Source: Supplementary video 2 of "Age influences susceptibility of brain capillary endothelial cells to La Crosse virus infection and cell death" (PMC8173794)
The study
The authors isolate brain capillary endothelial cells (BCECs), which form part of the blood-brain barrier, from weanling (about 3 weeks) and adult (over 6-8 weeks) C57BL/6 mice, grow them to confluence, and compare their response to La Crosse virus (LACV) in culture.

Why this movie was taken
It follows one culture of weanling BCECs exposed to LACV; a companion movie shows adult BCECs. The virus was left on for 1 h and removed, then Cytotox Green dye (250 nM) was added. Green fluorescence is used as a marker of cell death; it is overlaid on phase contrast, which shows all cells. Single panel, IncuCyte live imager, x10 objective, imaged every 3 h; the printed clock runs from 0 to 3 days. Field 1.75 x 1.29 mm, scale bar 400 µm. The virus dose and brain region for this well are not stated.

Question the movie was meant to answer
How do cell death and the appearance of the cell layer in weanling BCECs compare over the three days after LACV exposure with those in adult BCECs?

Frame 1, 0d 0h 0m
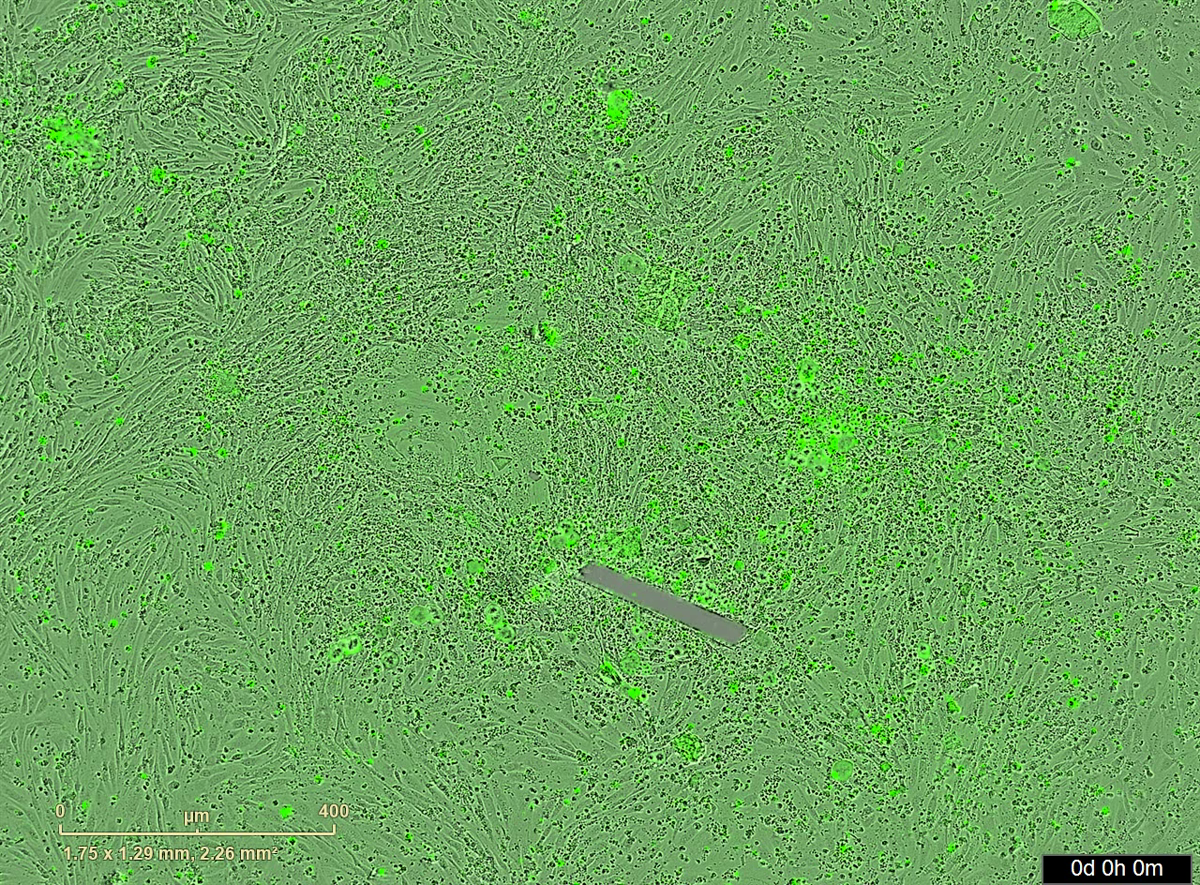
Brain capillary endothelial cells line the brain's microvessels, where tight junctions and low transcytosis restrict what passes from blood to brain. In culture they retain part of that barrier character as a flat, contact-inhibited monolayer. La Crosse virus is an RNA virus that replicates in the cytoplasm. An infected endothelial cell may contain it through interferon signalling, or may produce virus, lose its junctions and die. This experiment asks which outcome weanling cells tend toward. Cytotox Green is excluded by intact membranes and fluoresces on binding DNA, so bright spots report cells that have lost membrane integrity, not infection itself.

At the start, the layer is essentially confluent: elongated, spindle-shaped cells lie side by side in swirling streams, typical of cultured brain endothelium, with no obvious large gaps. Many small, round, dark bodies sit over them, densest in the central region; most lack strong dye signal and are probably debris or blood cells left from the isolation, though some could be loosely attached rounded cells. Scattered bright spots and a few clusters mark cells or remnants already dead. With the virus removed only recently, this is most likely background from preparation and handling, the baseline for judging later death; the even haze is not death signal.

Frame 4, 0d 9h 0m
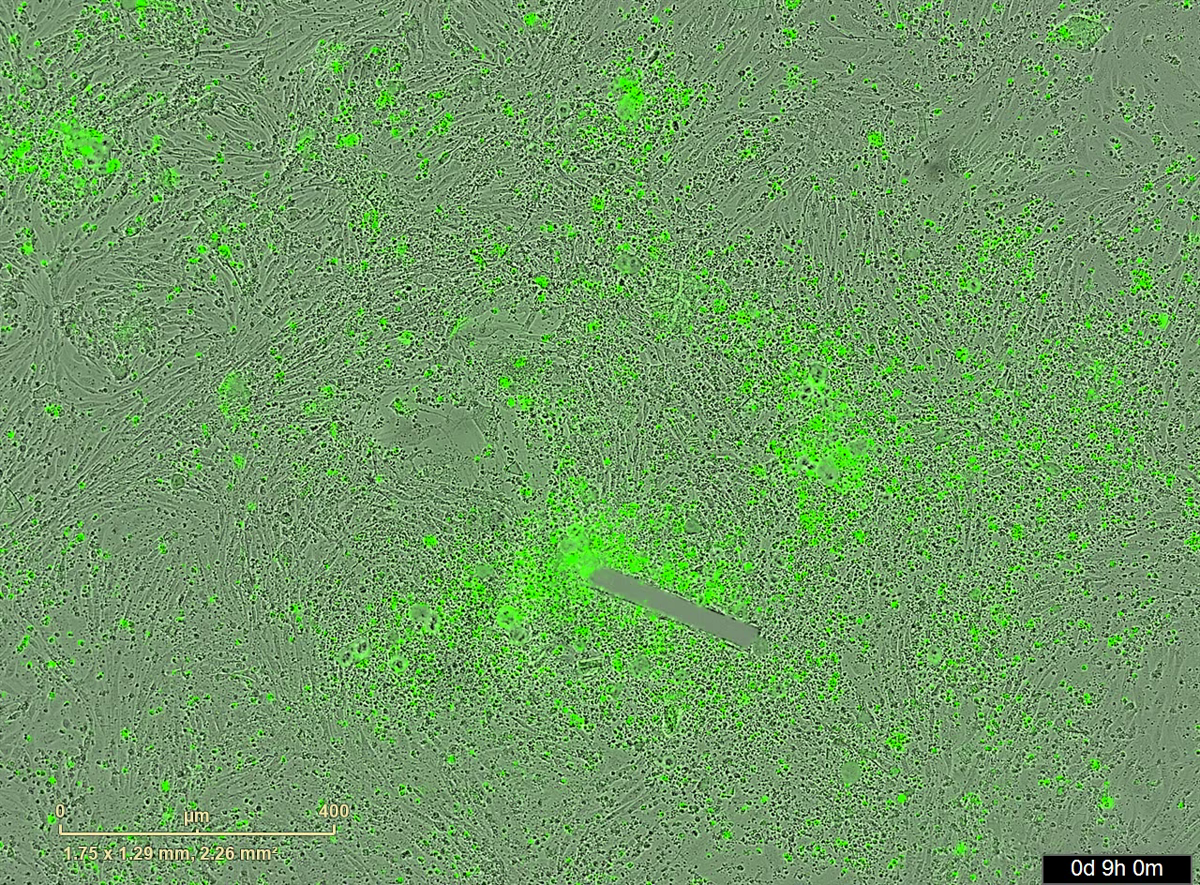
The spindle-shaped endothelial layer is still largely intact at 9 h, with its aligned streams preserved, while membrane-compromised material accumulates mostly among the small round bodies lying over it. Cytotox Green signal builds from a compact focus beside the rod-shaped debris by 3 h, then spreads through the surrounding bodies by 9 h. The older clusters also enlarge, while many stretches of spindle cells stay nearly free of signal. The fall in the even haze is a background change, not recovery.

This revises the earlier reading: many of the bodies probably carry DNA, so they cannot all be red cells or inert debris. They may be loosely attached cells now losing membrane integrity, or remnants slowly taking up dye; drift and settling could add to the clusters. LACV could be completing its first replication round by now, but widespread virus-driven lysis would be early. Without an uninfected culture here, handling stress remains at least as likely.

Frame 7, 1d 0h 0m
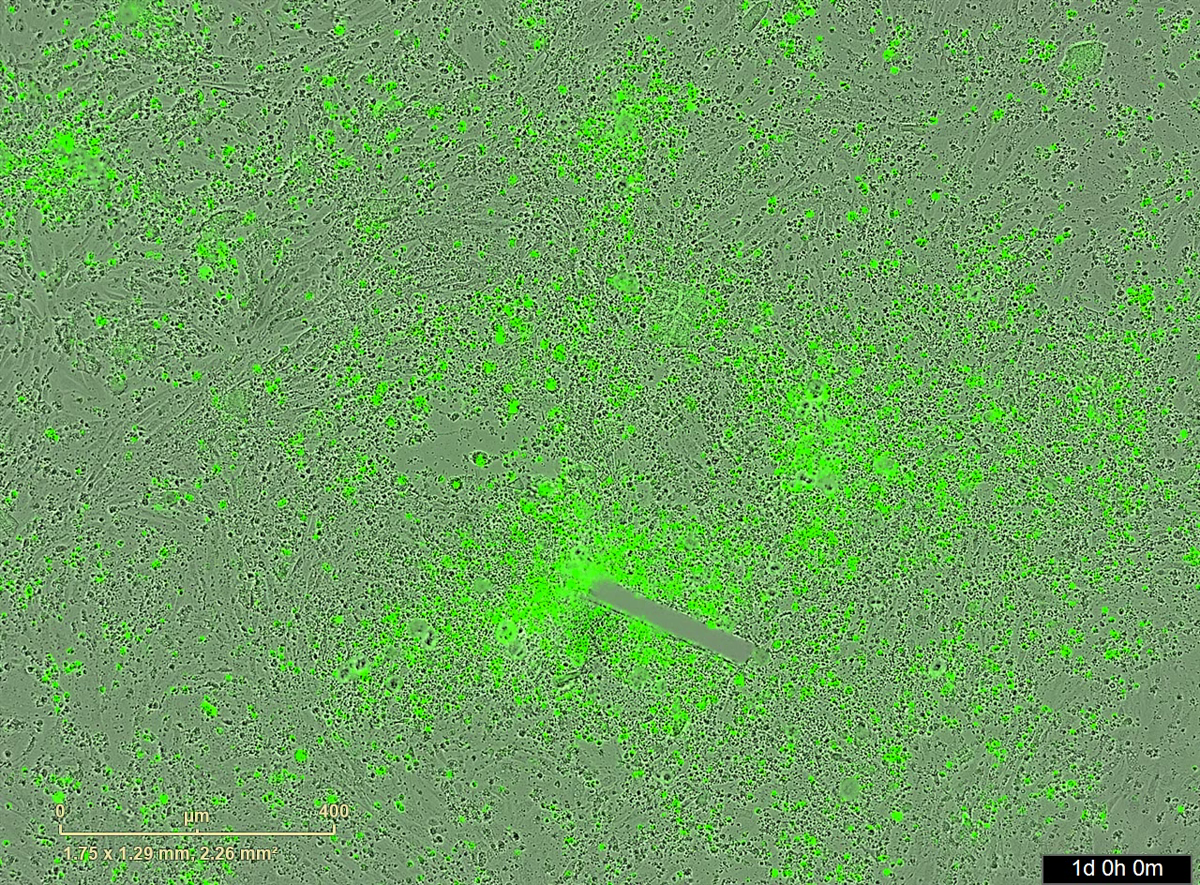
The endothelial layer itself now seems to be failing: between 12 and 21 h many spindle cells lose their close, parallel alignment, and the streams break into shorter, sparser lengths. Larger rounded cells appear around the clear central patch, and some become Cytotox Green-positive. New dye-positive cells also scatter above it, while the older clusters broaden. The picture changes little from 21 to 24 h, so most of this happened in the preceding 9 h.

Loss of shape outpaces dye uptake, as expected if cells round up and detach before their membranes fail. This timing fits LACV injury better than the 9 h signal did: after one or two replication rounds, shutdown of host protein synthesis and apoptosis could weaken adhesion and junctions. Infection itself is not visible, though, and culture stress or a slight focus change could contribute. Elongated cells persist, especially toward the edges, so the loss is patchy.

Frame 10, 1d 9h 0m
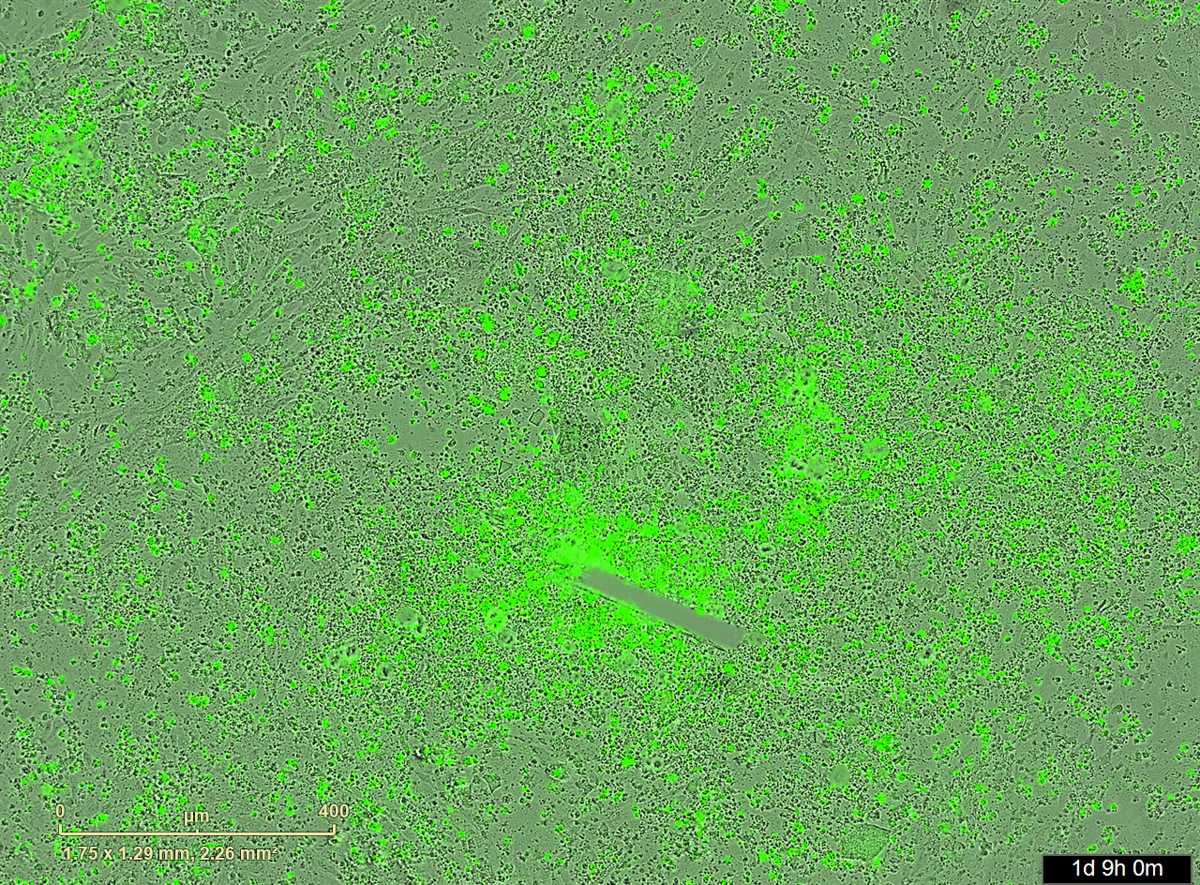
The endothelial layer goes on failing across much of the field. In the lower left, spindle streams that could still be traced at 24 h are almost gone by 27 h, and the gaps between loose bodies there show smooth ground with few cell outlines. Covering by loose bodies therefore cannot explain all of the loss: those cells have probably detached, or flattened beyond what phase contrast shows. Elongated cells, mostly free of Cytotox Green, stay visible in the upper left and along the top in the same frames, so a general focus change is not the cause. These survivors look broader and less tightly packed than at the start, as if spreading into vacated space.

Loose material also rearranges. Between 24 and 27 h small bodies scatter into the clear central patch, while the larger rounded cells at its edge disappear, having probably detached or been displaced. Dye-positive material shifts from one side of the rod toward its upper flank, and a new patch appears below the right-hand cluster by 30 h.

The dye-positive area grows only from about 13% to 15% of the field, apart from a general brightening of the even haze. Loss of the layer thus runs ahead of local dye uptake, as if many cells lift off before their membranes fail; the signal still cannot separate fresh deaths from moved remnants.

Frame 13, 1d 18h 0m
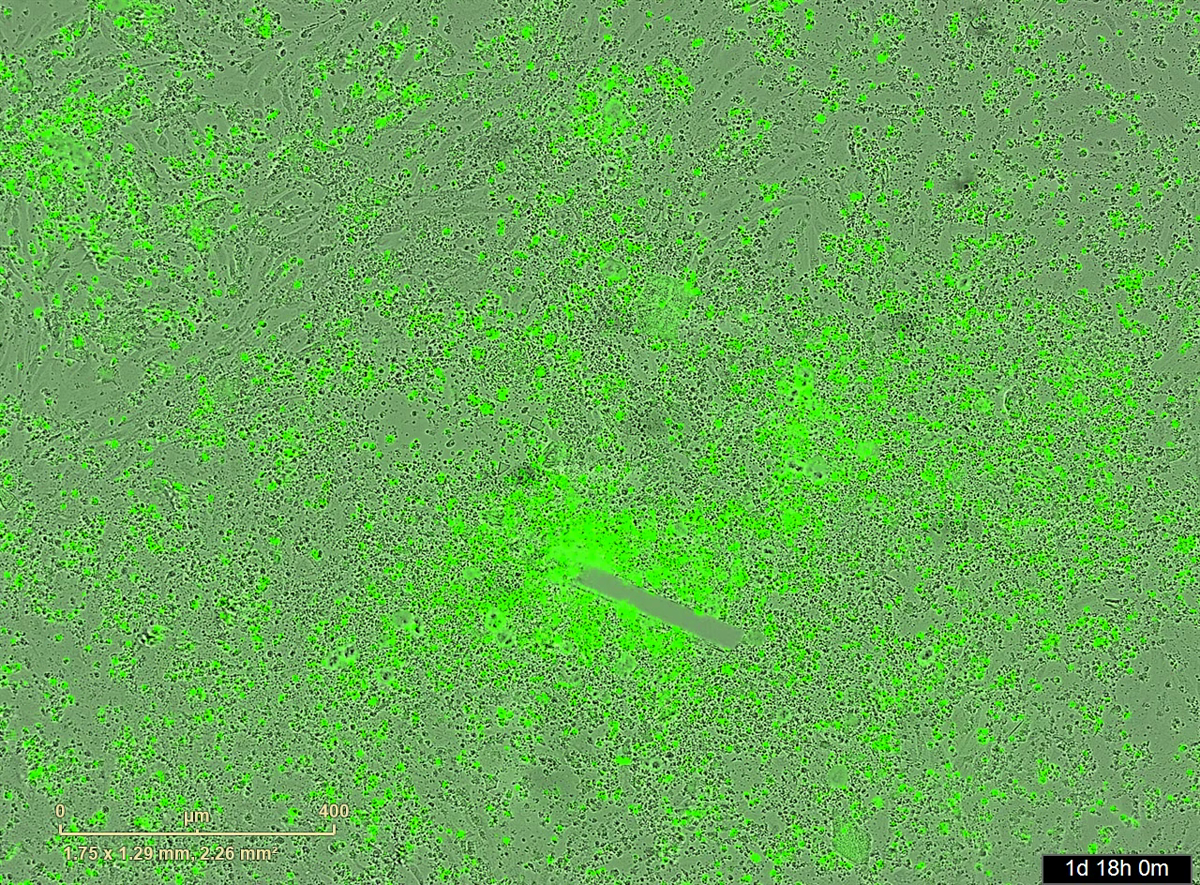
The surviving endothelium is now patchy: at 42 h elongated cells, mostly without Cytotox Green, remain in the upper left and along the top, but hardly any streams can be followed through the lower left, centre or right. Little more of the layer is lost during these 9 h. The remaining cells lie farther apart than the packed spindles of the first hours, with smooth spaces between them that could be bare ground or very flat cells.

Membrane-compromised material increases steadily but modestly, from about 15% to 17% of the field. It grows denser at the upper end of the rod and spreads through the lower left, while the upper-left cluster becomes looser and more scattered. Dark, out-of-focus clumps appear in different places at each time point, so material is still floating above the layer and resettling, and local brightening need not mean local death.

Elsewhere, cultured weanling brain endothelial cells have been reported to be more prone than adult cells to LACV infection and to bystander death (PMC10195820), so dye-positive cells here need not all be infected. The survivors could be uninfected, could restrain the virus, probably through interferon signalling, or could carry it without lysing. The dye cannot distinguish these, and intact membranes do not prove intact junctions.

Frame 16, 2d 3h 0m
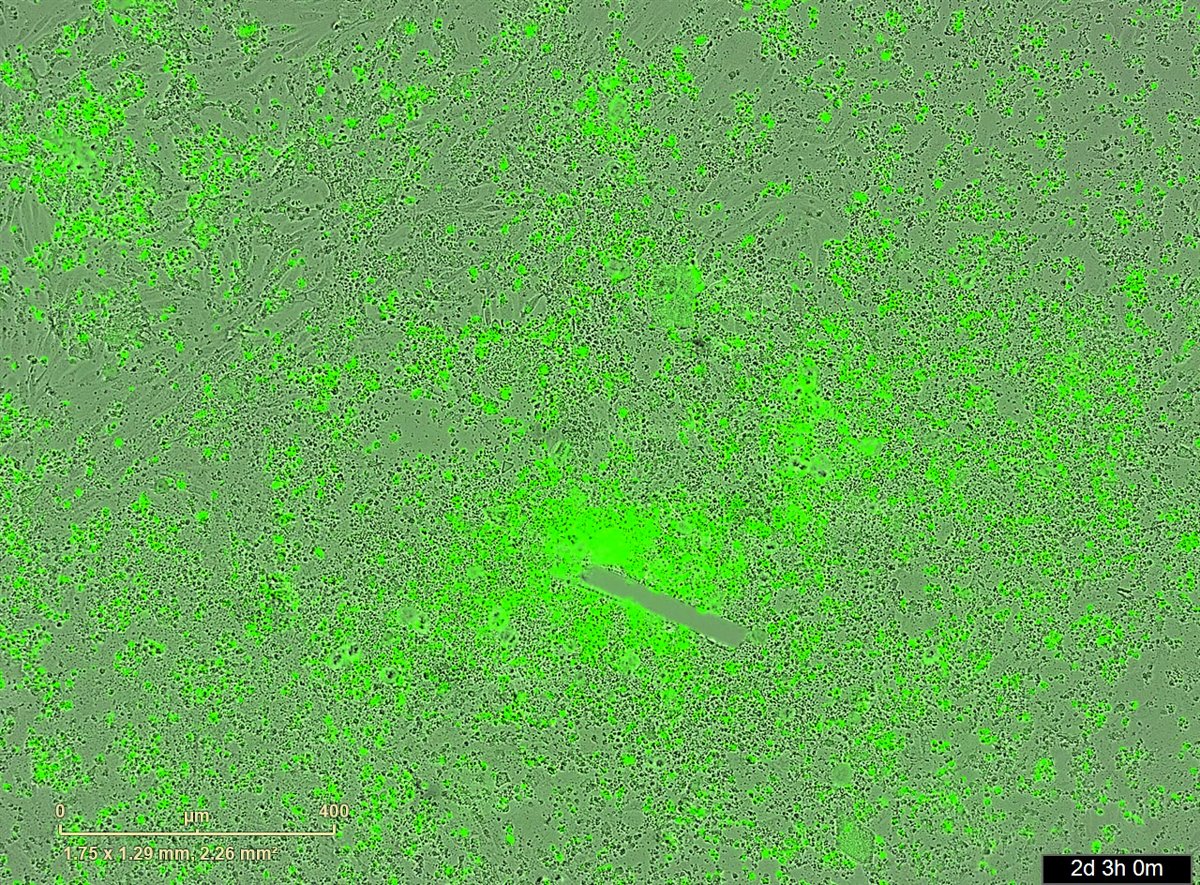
The elongated cells left in the upper left persist in loose groups. From 45 h onward those toward the left edge stand out more individually, and by 51 h some form fan-like groups with pale, smooth spaces around them; most still exclude Cytotox Green. Infected endothelium might look like this if its junctions and matrix contacts weakened before membranes failed, but pale spaces were already present here, and the overlying bodies have gathered into tighter clumps, so part of the change is probably uncovering. Whether the pale spaces are bare plastic or very flat cells is unclear.

Membrane-compromised material keeps rising slowly, from about 17% to 18% of the field. The clearest gain is in the lower left, where the spindle streams have gone and dye-positive bodies now cover about 15% of the area instead of 11%. Dead material is thus building up over ground that has lost its visible layer, by death on the spot, settling, or both. The signal beside the rod's upper end concentrates into a compact mass, most clearly by 51 h, and the upper-left cluster is dense again, so its loosening by 42 h was probably rearrangement of loose material, not loss of dead cells. No sudden wave of lysis appears.

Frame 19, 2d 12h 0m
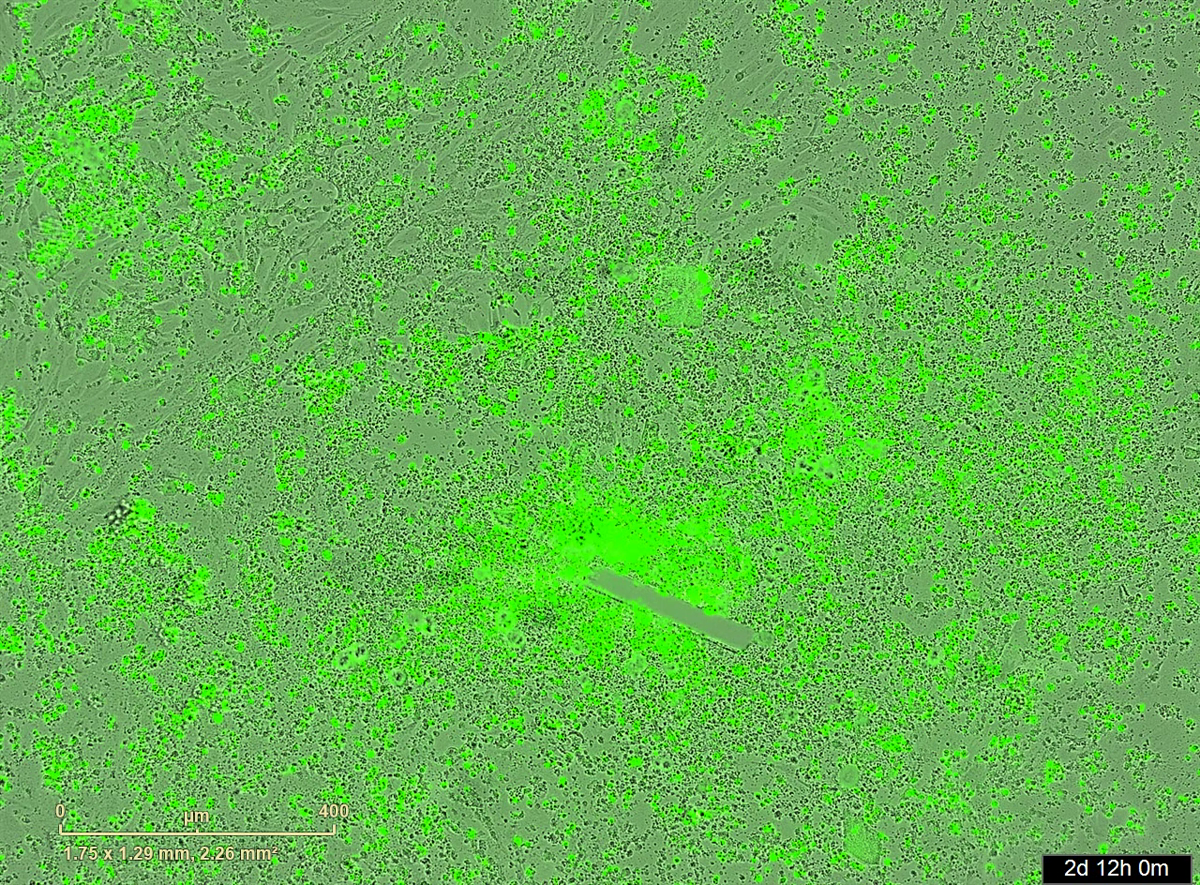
The remaining patches of elongated cells hold through 60 h. Cells across the upper left and top keep their shape and mostly exclude Cytotox Green, although no visible streams return in the lower left or right. Between the upper-left group and the centre, a patch widens from 57 h as loose bodies clear, showing a few elongated cells on otherwise smooth ground. This supports uncovering as part of the apparent loosening at 51 h, but it also shows that what lies beneath is sparse and no longer the packed sheet of the first hours.

Dead material continues to accumulate gradually, from about 18% to 20% of the field, without a burst. Signal above the rod extends along its flank toward the lower end, the upper-left cluster becomes broader and denser by 60 h, and the lower left gains more dye-positive bodies. The even haze also brightens at 54 h, which is a background change and not a jump in death. Coarse, dark clumps appear along the left side at 57 h and are largely gone 3 h later, leaving one beside a dye-positive group. They are probably floating aggregates of detached cells or remnants, so settling could account for some local gains. Slow membrane failure among loosely attached cells, with or without LACV, remains possible.

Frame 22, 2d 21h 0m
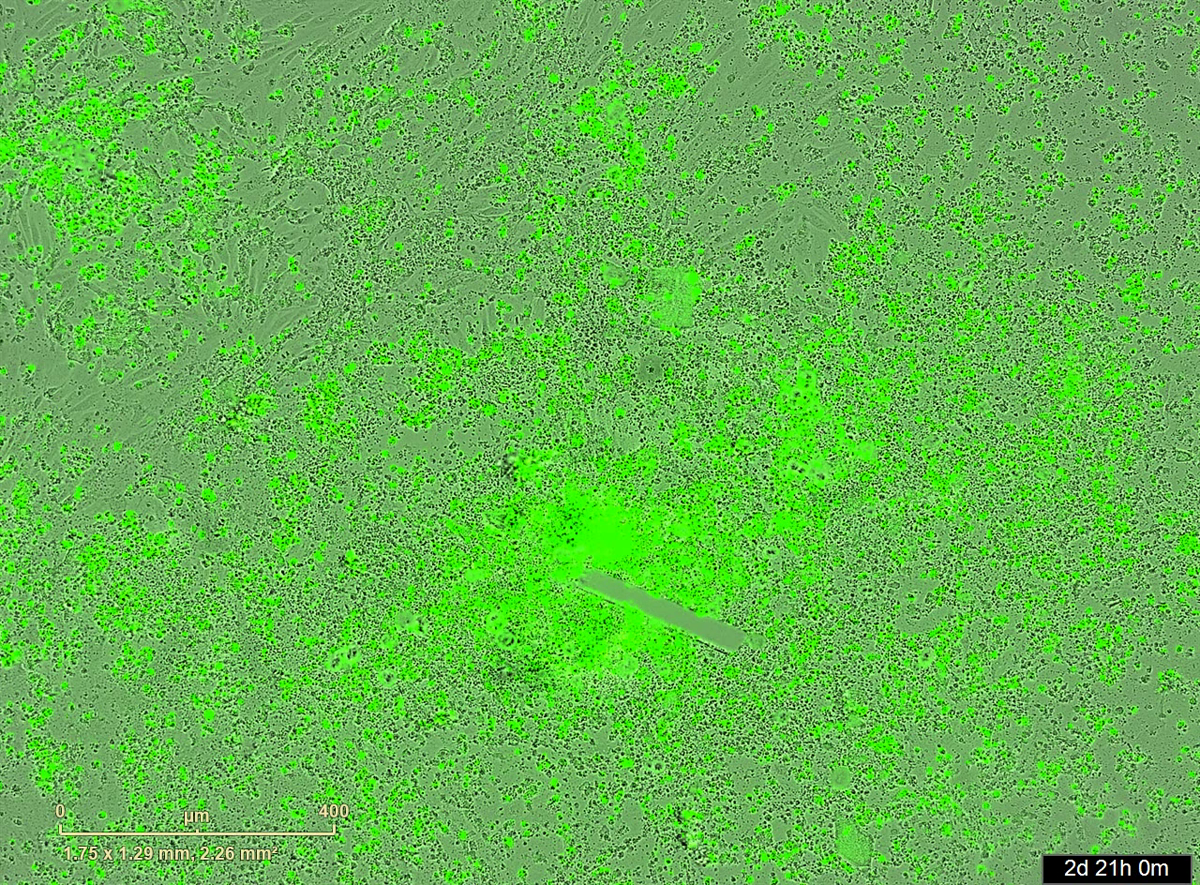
At nearly three days, the weanling endothelium survives visibly only in patches, with dead material over much of the rest. Elongated cells in the upper left and along the top keep their shape and mostly exclude Cytotox Green. By 63 h, a fan of spindle cells at the left edge stands clear as the lower margin of the neighbouring dye-positive cluster draws back. This again favours uncovering there, although the smooth spaces between the cells could also reflect retraction or the loss of neighbours.

Membrane-compromised material now covers about 22% of the field, up slightly from 60 h, and still shifts locally. Signal beneath the rod becomes denser and broader by 69 h, while the mass at its upper end stays compact. Several larger round cells or vesicles to its left hold their positions throughout, so they are probably attached; some carry dye, consistent with rounding and dying in place. Dark clumps nearby keep changing position, so settling can explain part of the gain.

Slow, continuing death after extensive loss of the visible layer fits LACV injury with bystander death, but also culture ageing. Whether weanling cells are more vulnerable depends on the adult comparison, ideally with uninfected controls.

